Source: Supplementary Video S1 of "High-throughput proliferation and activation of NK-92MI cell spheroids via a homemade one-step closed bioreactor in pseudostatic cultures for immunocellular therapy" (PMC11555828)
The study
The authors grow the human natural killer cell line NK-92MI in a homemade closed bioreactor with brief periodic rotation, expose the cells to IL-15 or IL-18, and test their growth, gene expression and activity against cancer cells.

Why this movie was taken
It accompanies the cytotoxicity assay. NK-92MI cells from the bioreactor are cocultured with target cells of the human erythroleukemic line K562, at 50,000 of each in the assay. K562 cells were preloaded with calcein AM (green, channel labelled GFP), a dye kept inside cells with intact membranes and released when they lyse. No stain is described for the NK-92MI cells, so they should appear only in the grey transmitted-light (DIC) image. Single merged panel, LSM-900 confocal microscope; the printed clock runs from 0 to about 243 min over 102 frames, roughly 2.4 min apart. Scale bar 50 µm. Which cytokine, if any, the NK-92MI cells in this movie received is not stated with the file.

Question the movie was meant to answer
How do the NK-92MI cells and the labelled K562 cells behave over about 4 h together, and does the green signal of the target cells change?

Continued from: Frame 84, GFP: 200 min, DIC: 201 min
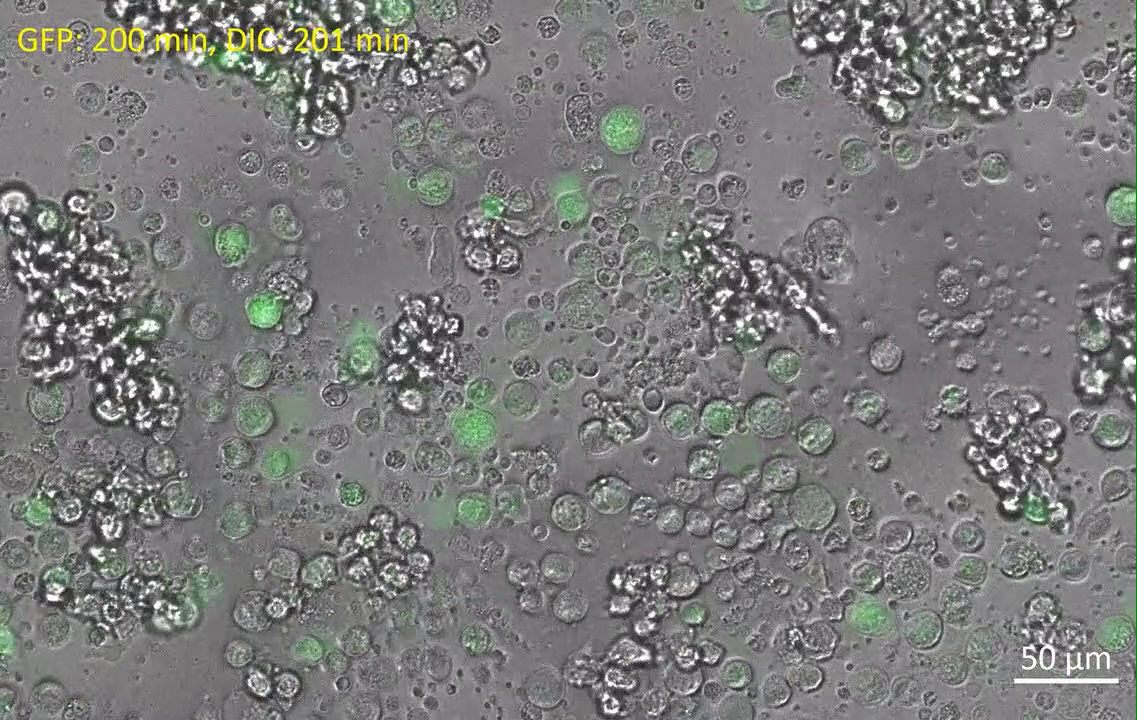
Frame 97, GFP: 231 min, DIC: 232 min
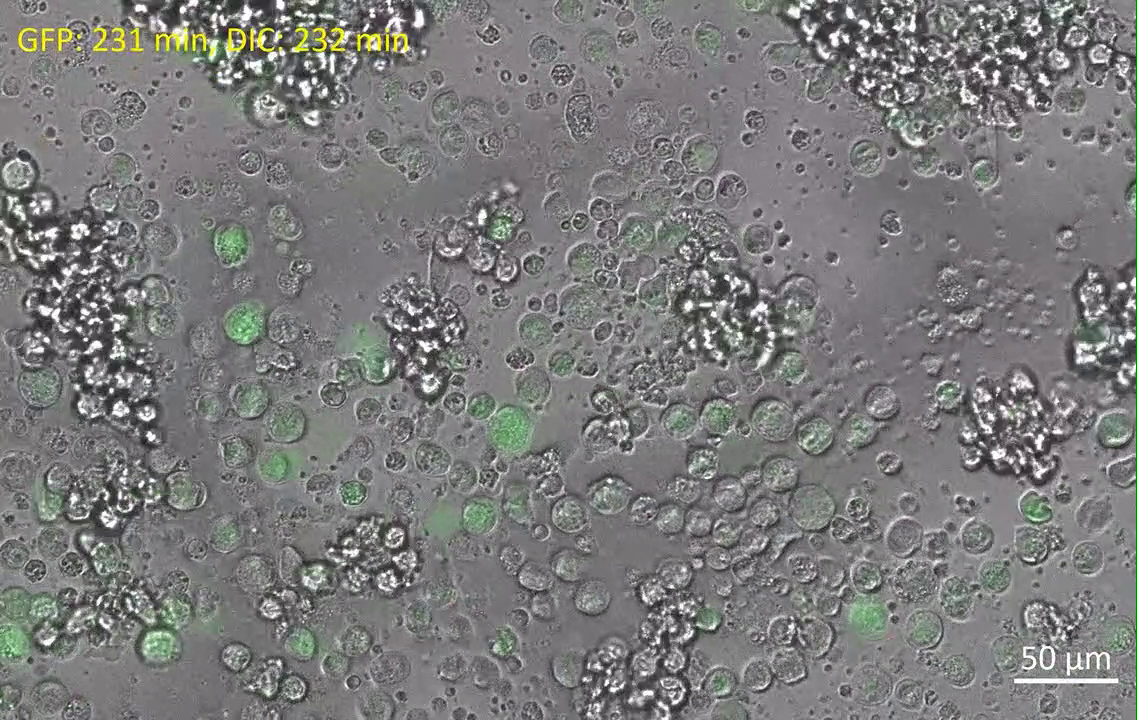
K562 membranes continue to fail singly, and one loss follows a brief visible contact. In the upper centre, unlabelled cells from a small group, presumably NK-92MI, stretched out to a filled target at about 198–202 min, when one pressed against its edge. They had begun to withdraw by about 205 min while the target still held dye. At 207 min its body and a blurred lobe above it were both empty, leaving a pale corpse with no killer on it. A hit followed by detachment fits this order, and the shared emptying suggests the lobe was a bleb.

The larger target above stayed filled through 209 min and was a grainy ghost in the same place by 212 min. A small unlabelled body lies just below it but no attack is evident, so delayed rupture after an earlier hit or unrelated damage are both possible.

Contact still gives unequal outcomes. Near the left clump, unlabelled cells change shape and shuffle against one bright target, yet it holds its dye. The target hauled against the lower-left knot has come back into focus by 226 min, round and filled, so it had probably not been lysed. The irregular target by the next clump looked round at 209–221 min before blurring again, so its height is changing and injury is unproven. The right-centre clump has withdrawn its arm, probably through crawling and adhesion.

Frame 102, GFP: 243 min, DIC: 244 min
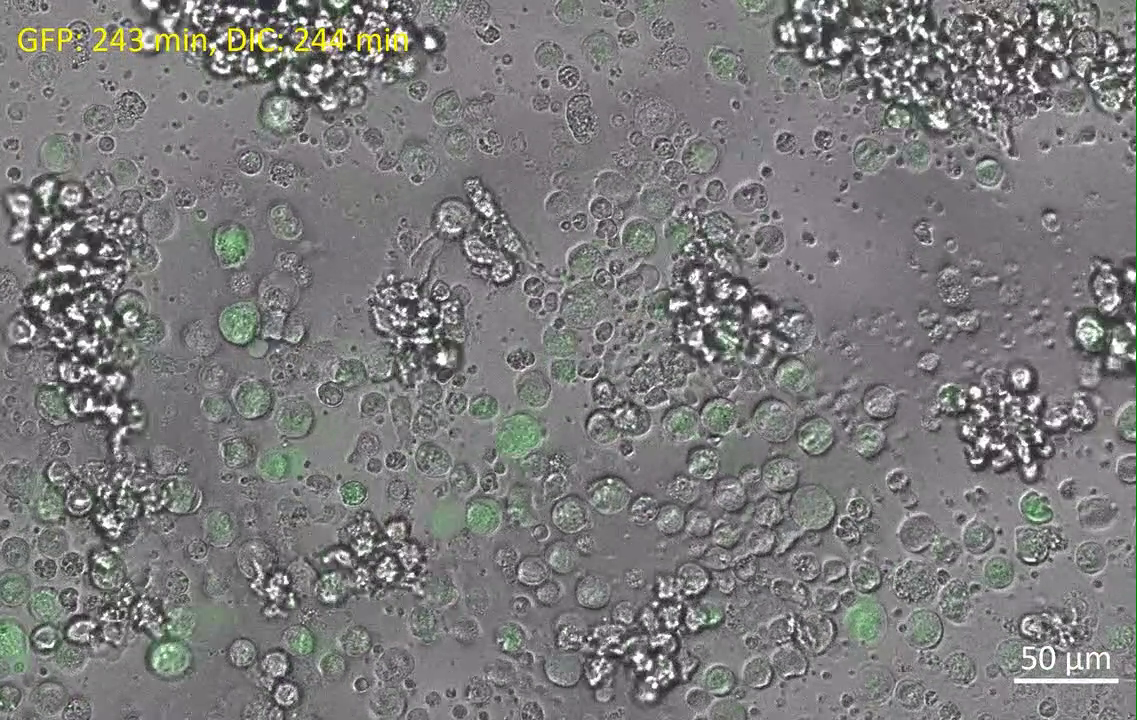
K562 membranes are still failing singly as the movie ends. In the upper centre, the small group of presumed NK-92MI cells still surrounded a small calcein-bearing body that it had carried since at least 200 min; the body held dye through 238 min and lost it by 240 min. The cells then lengthened and separated slightly, one trailing a thin process, as crawling killers do after letting go. Perforin-mediated lysis fits, though the body is smaller than most targets, so it could be a fragment, or it may have been moved out of focus.

The irregular target by the clump below kept diffuse calcein through 236 min and lost it by 238 min, leaving a pale body in place. This fits rupture of a cell held against presumed killers.

Contact still does not ensure rupture. Thin tethers linked the upper-right clump to one target at about 231–236 min, and unlabelled cells stretch against the bright target near the left clump; both hold dye. After four hours, grainy ghosts greatly outnumber filled targets. Only about ten labelled cells still stand out, and the longest-lived have dimmed gradually to roughly half their early signal, so slow leakage or bleaching adds to the abrupt losses. Without a target-only control here, spontaneous leakage cannot be subtracted from killing.

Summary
NK-92MI cells generally kill by forming a synapse and releasing perforin and granzymes. Calcein in K562 cells reports whether each target's membrane is still sealed. During roughly the first 8 min both populations settled and met, with most targets filled. The first convincing rupture came at 10–15 min. Membrane failure then spread cell by cell, typically over one or two frames, leaving pale, grainy corpses beside bright neighbours. Brightly filled targets fell from about 160 at 22 min to 60 at 70 min and 20 at 137 min. Contact gave unequal results: one target emptied at 82 min under an unlabelled cell that had held it for at least 19 min, the trio beside the right-centre clump faded slowly over 68–80 min, and nearly solitary targets also failed. Losses slowed from about 140 to 168 min, then reached late survivors through 240 min. Meanwhile unlabelled cells, presumably mostly NK-92MI, drew into larger clumps, probably through crawling and adhesion, with some merging by 137 min. By the end only about ten labelled cells stood out, all dimmer than at the start. Granule release was never visible, so the killing mechanism is inferred.

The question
The movie answers the question partly. It clearly shows calcein falling: labelled targets are abundant at 0 and 22 min, fewer at 106 min, and mostly dim or empty at 243 min. Single-cell losses at 15, 70, 82, 104 and 130 min, with corpses in place and bright neighbours, support membrane rupture. The presumed killers crawl, clump and touch targets. The best views of contact followed by loss are at 63–82 min, when an unlabelled cell stayed on its target until it emptied, and at 198–207 min, when the contacting cells withdrew shortly before. A target hauled onto a knot at 185–190 min probably survived. Many other targets fail with no visible killer. The longest-lived survivors also dim gradually to about half their early signal, so slow leakage or bleaching adds to the decline. Without K562 cells alone, NK-specific killing cannot be measured, nor can any cytokine effect.

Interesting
First, targets with no killer attached ruptured abruptly at 53, 104 and 212 min. Killers may have detached before delayed death, as the withdrawal just before the 207 min loss suggests, or the targets were already fragile. I am confident of the losses, not the cause. Tracking labelled NK cells with a target-only control and perforin inhibition would separate these.

Second, presumed NK-92MI clumps enlarged and compacted while some scattered targets survived. Clumping could trap killers, or concentrate killing at clump edges. Compaction is clear; its effect is a guess. Compare killing after gentle dispersal or LFA-1 blockade, controlling for LFA-1's role in target adhesion, and map deaths by distance from clumps.

Third, one target carried a calcein-filled lobe that emptied with its body at 128–130 min, leaving a clear blister, and another lobe and body emptied together at 207 min. Blebs sharing the cytosol are likely; apoptosis followed by secondary rupture, or gasdermin-mediated lysis, is possible. Imaging a caspase-3 reporter, annexin V and a membrane-impermeant DNA dye, with GSDME knockout, would test this.

